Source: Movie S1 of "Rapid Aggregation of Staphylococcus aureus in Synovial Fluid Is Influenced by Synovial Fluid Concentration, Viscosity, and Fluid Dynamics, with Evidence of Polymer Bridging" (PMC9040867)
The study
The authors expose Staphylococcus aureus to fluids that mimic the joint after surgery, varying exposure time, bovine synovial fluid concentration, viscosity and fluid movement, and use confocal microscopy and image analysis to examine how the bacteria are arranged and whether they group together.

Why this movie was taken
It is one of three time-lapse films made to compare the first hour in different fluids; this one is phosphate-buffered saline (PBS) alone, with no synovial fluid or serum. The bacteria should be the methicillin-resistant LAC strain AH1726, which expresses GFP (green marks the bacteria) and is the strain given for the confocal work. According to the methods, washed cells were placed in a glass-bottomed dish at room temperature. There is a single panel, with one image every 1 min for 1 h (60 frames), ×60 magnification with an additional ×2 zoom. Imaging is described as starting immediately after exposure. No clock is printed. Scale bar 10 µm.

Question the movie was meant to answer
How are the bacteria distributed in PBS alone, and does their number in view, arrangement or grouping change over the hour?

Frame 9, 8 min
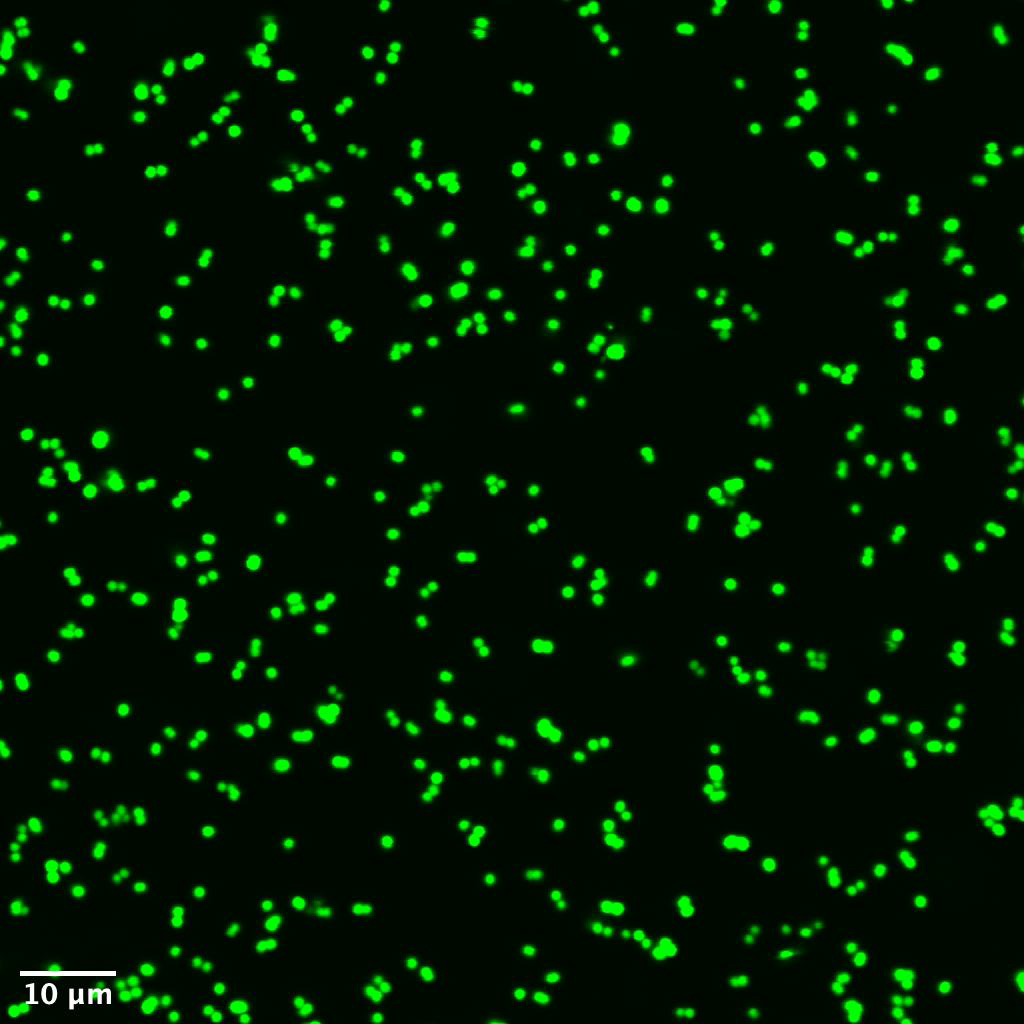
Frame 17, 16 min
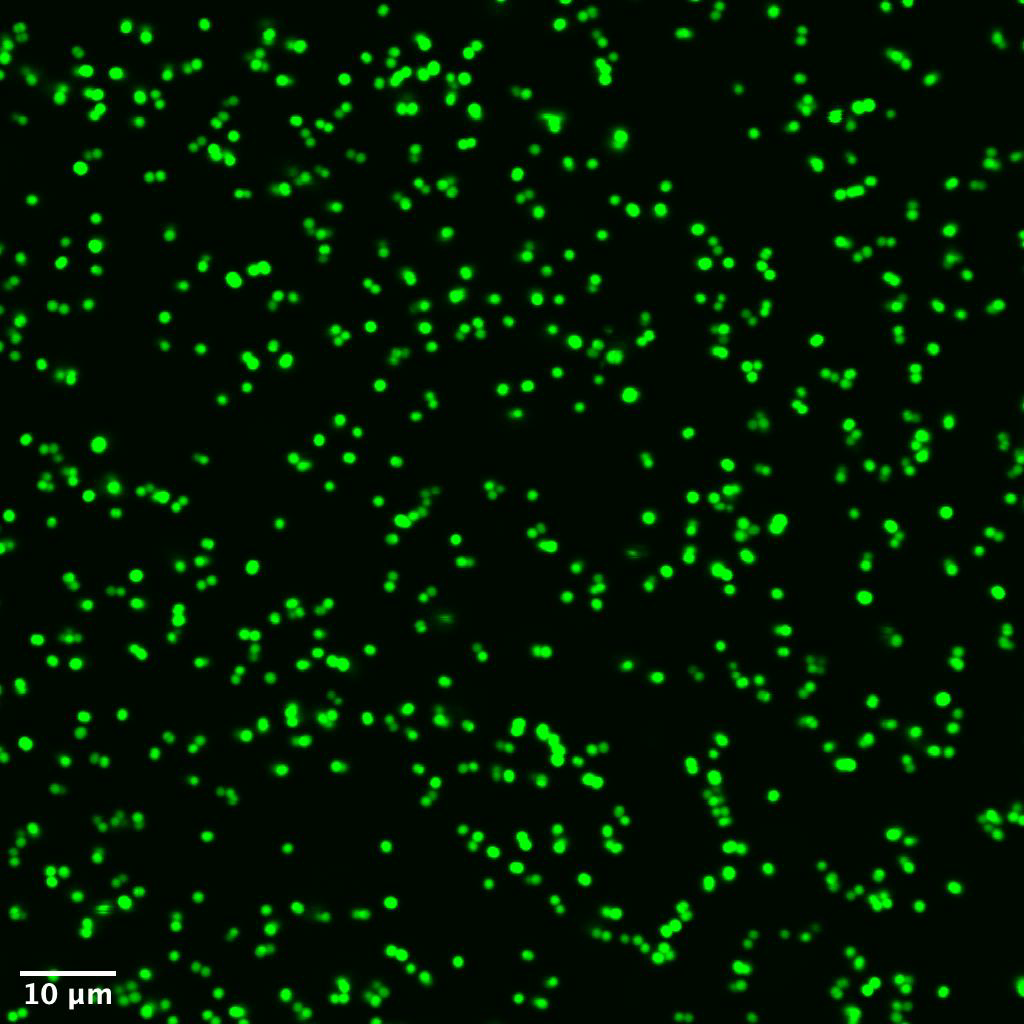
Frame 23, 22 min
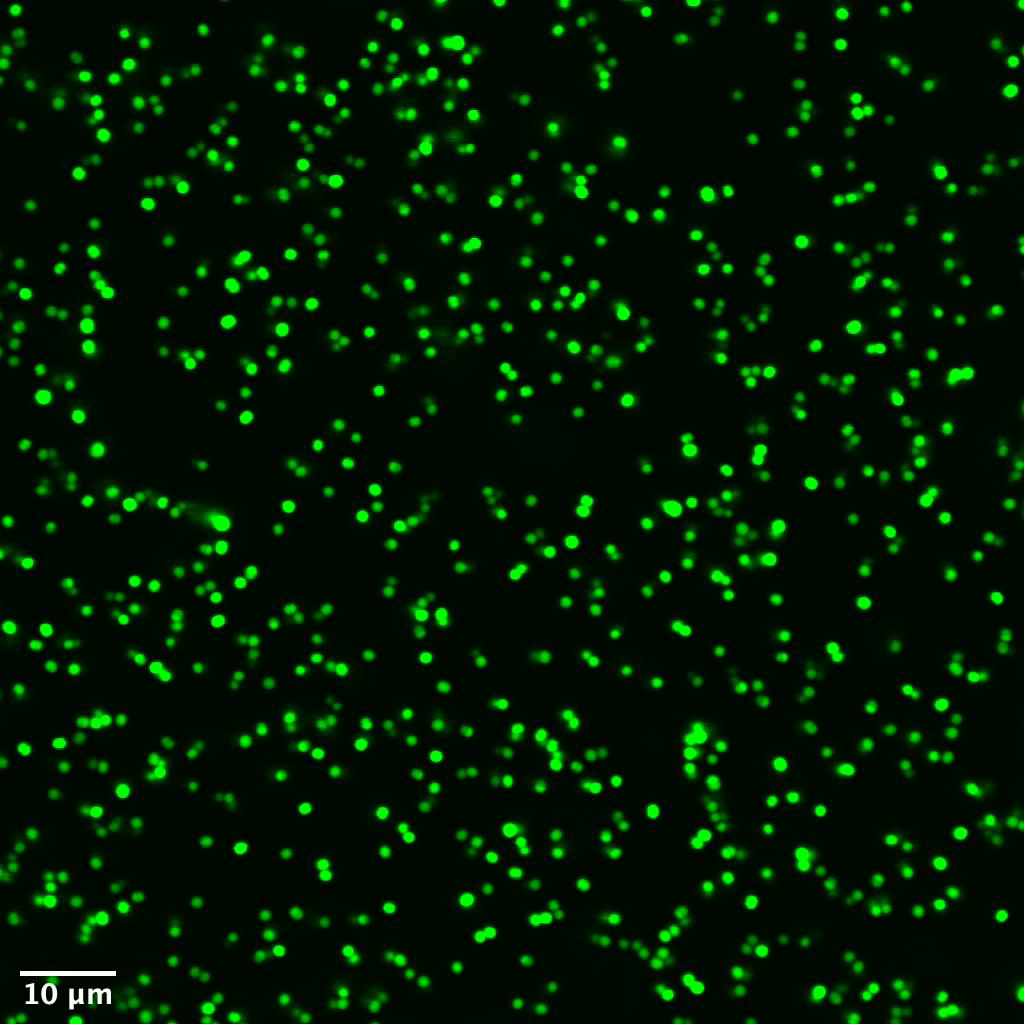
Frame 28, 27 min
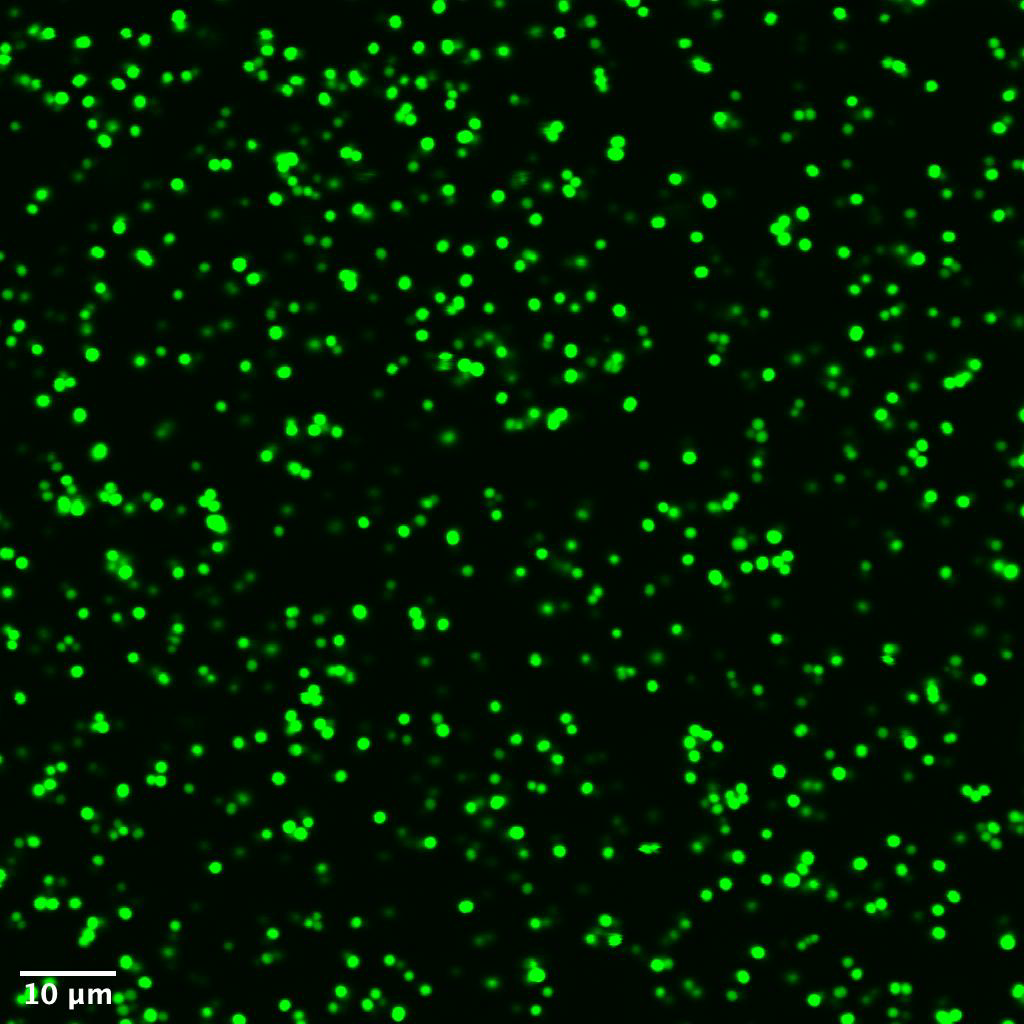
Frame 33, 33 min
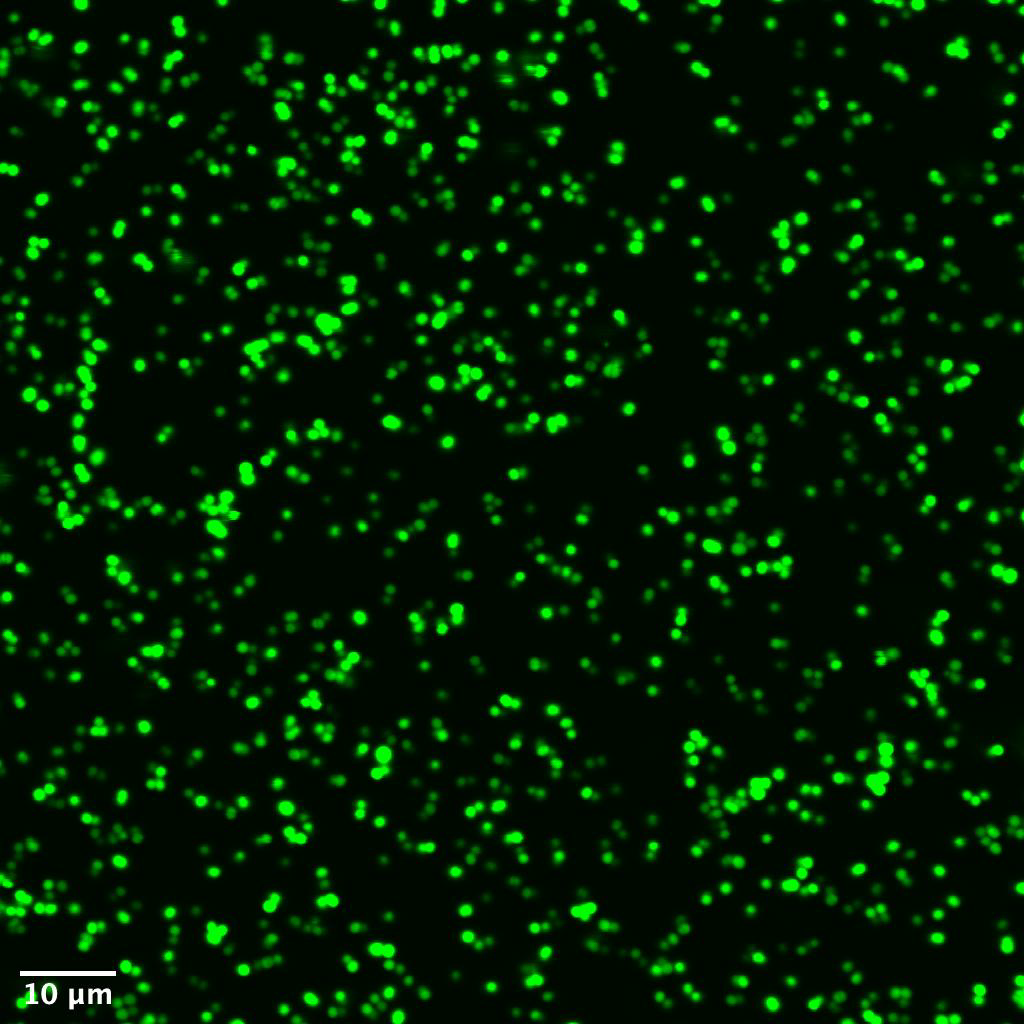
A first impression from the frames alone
Spaced newcomers seem to land together in loose strings, as if linked by something that GFP does not show. Seen: several newcomers appear within one to two minutes along a line or arc, often with open gaps between them. A short vertical group at 8 min is a chain of about five or six cells by 10 min. Three or four bright cells fill a line near the left edge between 18 and 20 min. A gapped diagonal trail arrives at 42-43 min, and several bright bodies land near one another at 57-58 min. Independent settling would scatter arrivals in both place and time. Inference: some cells may sink as loose flocks held by unlabelled material such as extracellular DNA, wall debris or polysaccharide carried through washing, or may be drawn along in one another's wake. If real, cells in PBS could be associated without touching, which a contact-based or size-based aggregate measure would miss. Chance alignment in a crowded field is the main alternative, and the examples were picked by eye.

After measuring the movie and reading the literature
Bacterial "strings" in salt solution look like chance
In one film of bacteria settling onto glass in plain buffer, cells sometimes land in lines within the same minute, but no more often than when the landing times are shuffled, so nothing in the film calls for invisible threads holding them together.

Not testable here: whether any invisible material links the cells. There is no stain, no enzyme treatment and no second PBS film. What can be tested is the premise that newcomers land together more than chance allows, and it came out negative.

Washed staphylococci settling through buffer should land one by one, as singlets or division pairs. The reader's strings are partly older than they look. At 8-10 min the vertical chain already exists and only gains cells at its ends and side. At the left edge, four units do appear along an arc in frames 20-21. At frame 43, three units appear in one minute and extend an existing trail. At 57-58 min a few scattered bodies land nearby.

I corrected drift, dropped frames around the two focus jumps, and found 878 arrival units in 50 frames. Arrival times were then shuffled with every landing site kept. Same-minute ratios were 0.84-1.10 from 3 to 30 µm. There were 12 collinear triplets against 11.7 expected, and 28 of 50 minutes with three or more linked newcomers against 26.5. No period stands out, and arrivals per minute are more even than random, the opposite of flocks.

The test is not blind. Injected strings at 3% of arrivals (3-6 µm spacing) or 5% (6-10 µm) were detected in 90% of trials. In synovial fluid and serum it finds co-arrival at 2-3 µm of 1.7-1.8-fold. That checks close-range landing only; with pieces merged, serum shows no significant excess, and many serum cells jiggle.

Some results lean the other way. Frame 12 has 13 close pairs against 6.1 expected (p=0.015 alone), but a maximum that large is ordinary among 50 frames (p=0.27). Ratios at 6-10 µm are slightly above one, never significant in the same minute. Landing centres show a 1.44-fold bump at 2-2.5 µm from settled cells, perhaps geometry, with no enrichment overall.

Why the eye sees strings is inference: newcomers sit near saturation (median 254) while the overall median falls to 132 by frame 56, and they stay bright for about ten minutes. Independent landings then stand out together.

The paper's figures show PBS cells dispersed, with small mean area and no visible clumps in dishes; related work finds about 4% aggregated in Ringer's solution. By the reader's own refutation criterion, the reading fails in this film. A contribution of a few per cent stays open.

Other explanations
The tests that would decide the cause (eDNA or polysaccharide stain, DNase, sonication, replicate PBS films) cannot be run here.
1. Loose flocks tied by unlabelled material. For: frame 20-21 arc, frame 43 triplet, the clumped frame 12. Against: no excess at any spacing; even arrival rate. About 3%, and only as rare cases.
2. Wakes or hydrodynamic pairing. Predicts excess at lag 0 or 1 min; pairs at 3-6/6-10 µm are 0.86/1.04 (lag 0) and 0.91/0.97 (lag 1). A weak lag-2 excess at 6-10 µm (268 against 243, p=0.045) is unexplained but has no lag-1 partner. About 1%.
3. Preferential attachment to settled cells, lengthening chains. For: 1.44x excess of landing centres 2.0-2.5 µm from the nearest settled cell and chain-end landings. Against: 0.95-1.01x at 1.2-2.0 µm and 0.43-0.62x closer (overlap is excluded by the detector); share within 0.8-2 µm is at or below random in all four periods. The bump may be geometry of doublet centres; not resolved.
4. Focus changes revealing existing rows. True at frames 28 and 47 (correlation 0.57, 0.52), which were left out; examples lie elsewhere.
5. Touching division products landing as one unit. Real, but ordinary contact clusters.

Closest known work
Nearest: PMC9040867 (source, passages and figures opened): same strain and setting, PBS cells small and dispersed; no arrival statistics seen. PMC8557890 (opened, passages): about 4% of S. aureus in Ringer's solution fall in the aggregate gate, 41-54% with BSF; same conclusion, by flow cytometry, which could break loose flocks. PMC7164621 (opened, passages): untreated cells mainly single; no landing times. PMC6420035 (opened, passages): simulations of random against preferential attachment; bears on rival 3 only. Not opened: PMC6411153, PMC10682433 (eDNA in biofilms of other species). Searches 21-23 and 29 returned no report of spaced co-settling staphylococci. What is left as new: no phenomenon, only a negative measurement with an upper limit for one film.

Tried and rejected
Global and 10-min-block time shuffles; three merge distances; four threshold pairs; lags 0, 1, 2, 3, 5; collinear-triplet and linked-group scans; four periods, small and large units, per-frame maximum and variance, arrival-rate dispersion. No consistent excess. Isolated low p values (listed in the observation) were put down to multiple testing; frame 12 was looked at separately. Nearest-neighbour landing preference showed no overall enrichment. S2 lag-1 excess at 10-15 µm (1.12x, p=0.02, unmerged) vanished on merging (1.06x, p=0.19). First S3 run failed because nearly every frame was excluded for low correlation; rerun without exclusions.

